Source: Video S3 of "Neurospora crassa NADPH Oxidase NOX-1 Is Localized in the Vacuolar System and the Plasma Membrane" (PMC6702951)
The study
The authors tag NOX-1, an enzyme that makes superoxide, with a fluorescent protein and film living hyphae and conidia (asexual spores) by confocal microscopy, comparing its position with markers of several cell compartments.

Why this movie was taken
It is part of the comparison with early endosomes. Conidia of two strains, one expressing NOX-1::mCherry (red; from the constitutive ccg-1 promoter) and one expressing GFP-YPT-52 (green; a Rab5-family GTPase that marks early endosomes), were plated together at high density on agar, conditions that induce conidial anastomosis tubes (CATs), through which conidia fuse. The cells filmed are heterokaryotic: after fusion they carry both labels. Single panel, with red and green overlaid on a grey bright-field image. 20 frames; the time between frames is not printed in the frames shown or stated in the text. Scale bar 2 µm.

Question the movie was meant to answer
Where are the NOX-1 and early endosome signals relative to each other in these cells, and how do the labelled structures behave over time?

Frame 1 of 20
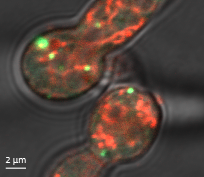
These are Neurospora conidia, about 7–8 µm across, sharing cytoplasm after fusion, so both labels occupy the same cells. NOX-1 is a membrane-spanning enzyme that passes electrons from NADPH to oxygen, making superoxide on the far side of whichever membrane holds it; its location therefore decides where the oxidant appears. YPT-52, like other Rab5 proteins, should sit on early endosomes, which receive material from the plasma membrane and, in filamentous fungi including Neurospora, travel along microtubules; kinesin-3 and dynein drive this in several species (PMC4148197). The test is whether NOX-1 travels through these endosomes or resides elsewhere.

At the start, NOX-1 lies mostly on internal membranes: branching strands in the upper cell's outgrowth, which at several micrometres wide looks more like a germ tube than a slender CAT, and clumps in the lower conidium, where some signal rings a dark round body, probably a nucleus or vacuole. No continuous plasma-membrane rim stands out. This suggests ER or connected tubules and vacuoles, though the constitutive promoter could load the secretory pathway. YPT-52 marks a few discrete bodies. In the upper conidium several touch or partly overlap NOX-1, including one about 1.2 µm wide, possibly an endosome cluster; in the lower, two are largely separate. One optical section cannot distinguish shared membrane from close contact; joint movement would be stronger evidence.

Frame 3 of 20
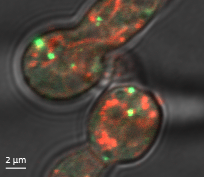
The NOX-1 compartment is remodelling while most bright YPT-52 endosomes hold their places, so the two behave differently. In the lower conidium, the broad NOX-1 mass along one flank gives way to a few compact bodies, while the partial ring around the dark organelle persists. In the upper cell, a long NOX-1 strand becomes clear from the outgrowth into the conidium. Such changes fit tubules fusing, rounding up or being pulled along the cytoskeleton. Average NOX-1 signal also falls, by about a third in the upper conidium and a fifth in the lower, so movement out of the section or mCherry bleaching probably hides some fainter membrane.

Overlap is short-lived on the small endosomes. The one beside the upper conidium's large YPT-52 body loses nearly all its mixed signal, far more than NOX-1 dims overall; another, at the end of a NOX-1 rod, disappears from view while NOX-1 remains nearby. Conversely, an endosome appears beside the ringed organelle and then partly overlaps NOX-1. This favours contact or crossing paths over stable residence of NOX-1 on these endosomes, but brief cargo exchange remains possible. The large YPT-52 body becomes irregular, then more compact, and keeps a mixed edge, supporting a cluster with NOX-1 alongside.

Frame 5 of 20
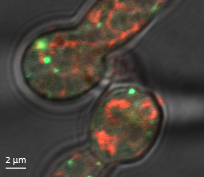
NOX-1 membrane reorganises as a connected network while the smaller YPT-52 endosomes change from frame to frame. In the outgrowth, separate NOX-1 strands give way to a curved loop around a region about 2.5–3 µm wide. On the lower conidium's flank, separate bodies become an arc around a smaller round organelle. Membrane wrapping nuclei could look like this, but so could tubular and spherical vacuoles. The long strand now meets a round, dark body about 1 µm wide, filled with weak NOX-1 signal, which leans toward vacuoles because mCherry often survives in their lumen. This body has lain beside the upper conidium's large YPT-52 cluster since the start, so the two may be docked.

The mixed body beside the ringed organelle disappears, leaving only haze, and another small, partly mixed endosome appears briefly beside the lower NOX-1 mass. Both may have moved by motor transport or left the optical section. The upper conidium's second endosome elongates, then rounds again with NOX-1 alongside. Its large YPT-52 cluster looks diffuse and keeps some overlap, though the overlap shifts within it, so not all overlap is short-lived; closely packed, separate membranes remain plausible.

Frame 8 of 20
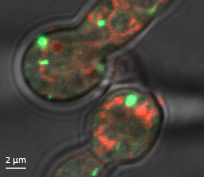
NOX-1 membrane keeps changing shape around organelles that stay put, while some YPT-52 endosomes compact or enlarge. In the lower conidium, the arc beside the dark round organelle resolves into a nearly closed ring of beads, almost 3 µm across, then scattered beads, then an arc again. The smaller flank ring fills with diffuse NOX-1 signal before becoming clumped. Beads could be tubules pearling or cut in cross-section; the filled disc could be a vacuole lumen or a section grazing its surface. Vacuoles and nuclear-envelope ER remain possible, and so do prevacuolar compartments, which in Neurospora hyphae form 1–3 µm rings and horseshoes that change shape rapidly and lack Rab5 (PMC10124863).

The endosome under this conidium's cortex first holds still, then moves inward and roughly doubles in width, to about 1.2 µm. Rab5 promotes endosome tethering and fusion, so clustering or fusion is likely, although focus may contribute. NOX-1 overlaps its inner edge in one frame, then separates: contact without lasting shared identity. In the upper conidium, the elongating endosome stays beside a NOX-1 strand. The large cluster, diffuse at first, sharpens into a bright sphere and then shows only a small mixed patch, so part of its earlier overlap may have been blurred signal from NOX-1 next to it. In the outgrowth, a curved YPT-52 body over 1 µm long breaks into irregular pieces and then rounds up.

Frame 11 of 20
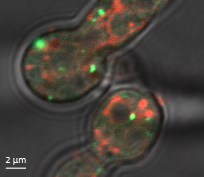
Most smaller YPT-52 endosomes are mobile and short-lived in this section, while the upper conidium's large one and most NOX-1 membrane stay in place. The lower conidium's large endosome vanishes within one frame; a smaller one then appears deeper, between the dark organelle and the NOX-1 mass, and stays nearby with slight mixed signal. They may be the same endosome after transport or splitting, but loss of focus fits too, so my earlier reading of its growth as clustering or fusion is less secure. In the outgrowth, a round endosome gives way to a brighter streak about 1.6 µm long, then two small bodies, suggesting motor-driven movement or stretching and fission, if these are the same membrane. Another endosome appears at the upper conidium's cortex facing its neighbour and steps inward by less than 1 µm.

The flank NOX-1 mass briefly resolves into two adjoining rimmed discs, then compacts into two round bodies, strengthening the vacuole reading there. When the upper conidium's elongating endosome disappears, NOX-1 beads remain. The persistent large cluster keeps a small mixed patch at its edge and still lies beside the vacuole-like body. Contact therefore continues, but I see no convincing joint movement.

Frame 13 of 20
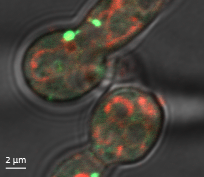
The upper conidium's large YPT-52 endosome stops holding its place and crosses about 3 µm toward the outgrowth in one frame. The round body filled with weak NOX-1 signal shifts the same way, about 1.7 µm, ending directly beneath the endosome, and a small NOX-1 patch stays on the endosome's trailing edge. This qualifies my earlier finding of no joint movement: the two have been side by side all along and may be tethered, perhaps an endosome docked to a vacuole. A tiny YPT-52 body at the far cortex stays put, and the thin tail pointing ahead fits a tubule pulled along a microtubule, so motor-driven transport is more likely than flow of the whole cytoplasm.

NOX-1 membrane behind them reorganises at the same time. Beads at the conidium's rear give way to a curved strand about 6 µm long, one end of which reaches toward the moved vacuole-like body; it could be a tubule drawn out behind that body or one entering the section. The endosome facing the neighbouring cell fades to haze.

The outgrowth's paired endosomes give way to one compact oval with NOX-1 at one end, probably by reclustering. In the lower conidium, NOX-1 beads become a crescent around the dark organelle and the two flank bodies join into one mass, with no bright endosome beside them.

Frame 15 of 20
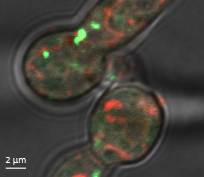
The upper conidium's large YPT-52 endosome stretches into the outgrowth's neck while its rear stays against the vacuole-like body, which strengthens the case for a tether. Its main lobe advances another 1.4 µm or so, then nearly stops. The round body filled with weak NOX-1 signal barely shifts. The endosome's thin extension, which pointed ahead, now trails back toward that body and thickens into a second lobe that touches it. A motor pulling the front while a contact holds the rear could do this; opposing motors or a cluster starting to separate fit as well. The outgrowth's other endosome loses the NOX-1 at its end while barely moving.

The long curved NOX-1 strand persists for a frame and then starts to break up. A new endosome appears against one of its pieces without evident mixed signal, again suggesting contact rather than shared membrane. Faint YPT-52 haze and a streak also appear in the middle of the conidium, probably endosomes near the edge of the section.

NOX-1 membrane continues remodelling locally. In the lower conidium, the crescent becomes a cap plus two patches around the same dark organelle, and separate pieces near the base give way to a strand about 2.5–3 µm long, probably a tubule extending or entering the section.

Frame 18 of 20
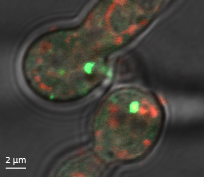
The large YPT-52 endosome and its vacuole-like neighbour come apart, so the tether I proposed is long-lived but not permanent. In the next frame the endosome still abuts that body, with a lobe reaching ahead into the neck; the two lobes then draw back into one oval, and the dark body is no longer beside it. A similar body with weak NOX-1 signal lies about 2 µm back in the conidium, probably the same one after release, or another entering the section. The endosome and its outgrowth neighbour then vanish in one frame while the NOX-1 loop beside them persists, so they probably moved away or left the section.

A different YPT-52 body, already present before that loss, stretches and advances about 1.7 µm toward the junction with the adjoining cell without obvious NOX-1. YPT-52 haze at that junction could mean trafficking toward it, but I see no passage between cells.

In the lower conidium, a large endosome appears against the flank NOX-1 compartment, then compacts. Its centre carries extra signal in the NOX-1 channel, which could be NOX-1, membrane above or below, or spill-over from very bright GFP. The adjacent NOX-1 compartment now forms a ring, supporting a vacuole-like body, while the cap by the dark organelle and the basal strand give way to patches.

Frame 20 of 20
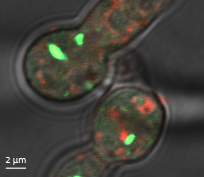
The YPT-52 endosomes keep redistributing while NOX-1 membrane remodels largely in place. In the upper conidium, the endosome that had approached the junction is replaced by a larger oval about 1.8 µm farther inside, and the junction haze fades, so my suggestion of traffic toward it loses support. A thin YPT-52 streak appears near the far cortex at the same time. By the end the oval is gone and a spindle about 2 µm long lies along nearly the streak's line, probably an endosome pulled along a microtubule, or a merger of the two. Its pale core leaves limited NOX-1 overlap possible, though spill-over from bright GFP could do the same. An endosome is again visible at the outgrowth's neck, within about 0.5 µm of where the large one vanished, and barely moves; the large endosome may only have left the section briefly.

In the lower conidium, the flank endosome disappears while NOX-1 there compacts, then spreads around small unlabelled cavities, fitting clustered vacuoles or a prevacuolar compartment. A compact endosome then appears deeper beside a NOX-1 clump, with a sharp boundary. Overall, the movie favours repeated and sometimes lasting contact between mostly separate compartments; brief exchange remains possible.

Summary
NOX-1, a membrane enzyme that makes superoxide, and YPT-52, an early-endosome GTPase, share the cytoplasm of these fused conidia but label compartments that behave differently. The frame interval is unknown, so times are frame numbers.

NOX-1 occupies strands, rings and clumps that reshape mostly in place. In the outgrowth, a loop forms around an unlabelled region by frame 5 and remains, dimmer, at frame 20. In the upper conidium, a curved strand about 6 µm long forms at frame 13 and breaks up from frame 15. In the lower conidium, the flank compartment passes through rings, discs (frame 9) and a cavity-filled mass (frame 20), resembling vacuoles; elsewhere ER or nuclear envelope remains possible. Average NOX-1 signal falls by more than half over the movie, much of it in the first frames, probably through bleaching, although one patch outside the cells barely fades.

YPT-52 endosomes move, stretch, compact and disappear. The upper conidium's large endosome holds its place through frame 12, crosses about 3 µm by frame 13, extends into the outgrowth's neck at frames 14–16 and is gone at frame 18, though an endosome lies at nearly the same site in frames 19–20. Selective movement suggests motors on microtubules. By frame 20, a spindle-shaped endosome occupies the conidium. Some disappearances are probably loss of focus.

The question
NOX-1 and early endosomes are mostly separate but often touch. Mixed signal is strongest in frame 1, when NOX-1 is also brightest. Small endosomes gain and lose it within a frame or two, whereas the large endosome keeps a small mixed patch at its edge through frame 13. Contact can last: a vacuole-like body with weak NOX-1 lies beside the large endosome from frame 1, shifts with it at frame 13 and still touches it at frame 16, then separates at frame 17. At frame 20 the lower endosome meets a NOX-1 clump along a sharp boundary; the spindle's pale core could be overlap or spill-over from bright GFP.

The movie answers this partly: it argues against early endosomes as NOX-1's main residence, but one optical section cannot exclude brief exchange or a small NOX-1 pool.

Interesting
1. NOX-1 membrane surrounds persistent organelles (outgrowth, frames 5–20; lower conidium, frames 1–15). If these are nuclei, NOX-1 lies in nuclear-envelope ER, as found for the NOX enzymes of Botrytis (PMC3572182). If vacuoles, it lies in their membrane, or mCherry is surviving degradation there. Prevacuolar compartments, which in Neurospora hyphae are 1–3 µm rings and horseshoes without Rab5 (PMC10124863), also fit the smaller rings. Moderately sure of the wrapping, unsure of identity. Test with nuclear, ER, Rab7 and vacuolar markers and natively expressed NOX-1.

2. The bright YPT-52 bodies are larger late: they average about 0.5 µm² in area in frames 1–7 and 0.8–1.1 µm² in frames 17–20, with only two to six bodies per frame. Rab5-driven clustering or fusion could do this, as could light stress, GFP-YPT-52 overexpression or focus. Low confidence. Test with fast volume imaging, reduced light and native expression.

3. The large endosome waits, then moves abruptly (frames 12–13) together with its vacuole-like neighbour, and its rear lobe stays against that body while its front enters the neck (frames 14–16). This suggests motors pulling on an endosome docked to a vacuole or prevacuolar compartment. Fairly sure of the movement and contact, if each is one organelle throughout; the tether is a guess. Test with microtubule depolymerisation, kinesin-3 or dynein mutants, and contact-site reporters.

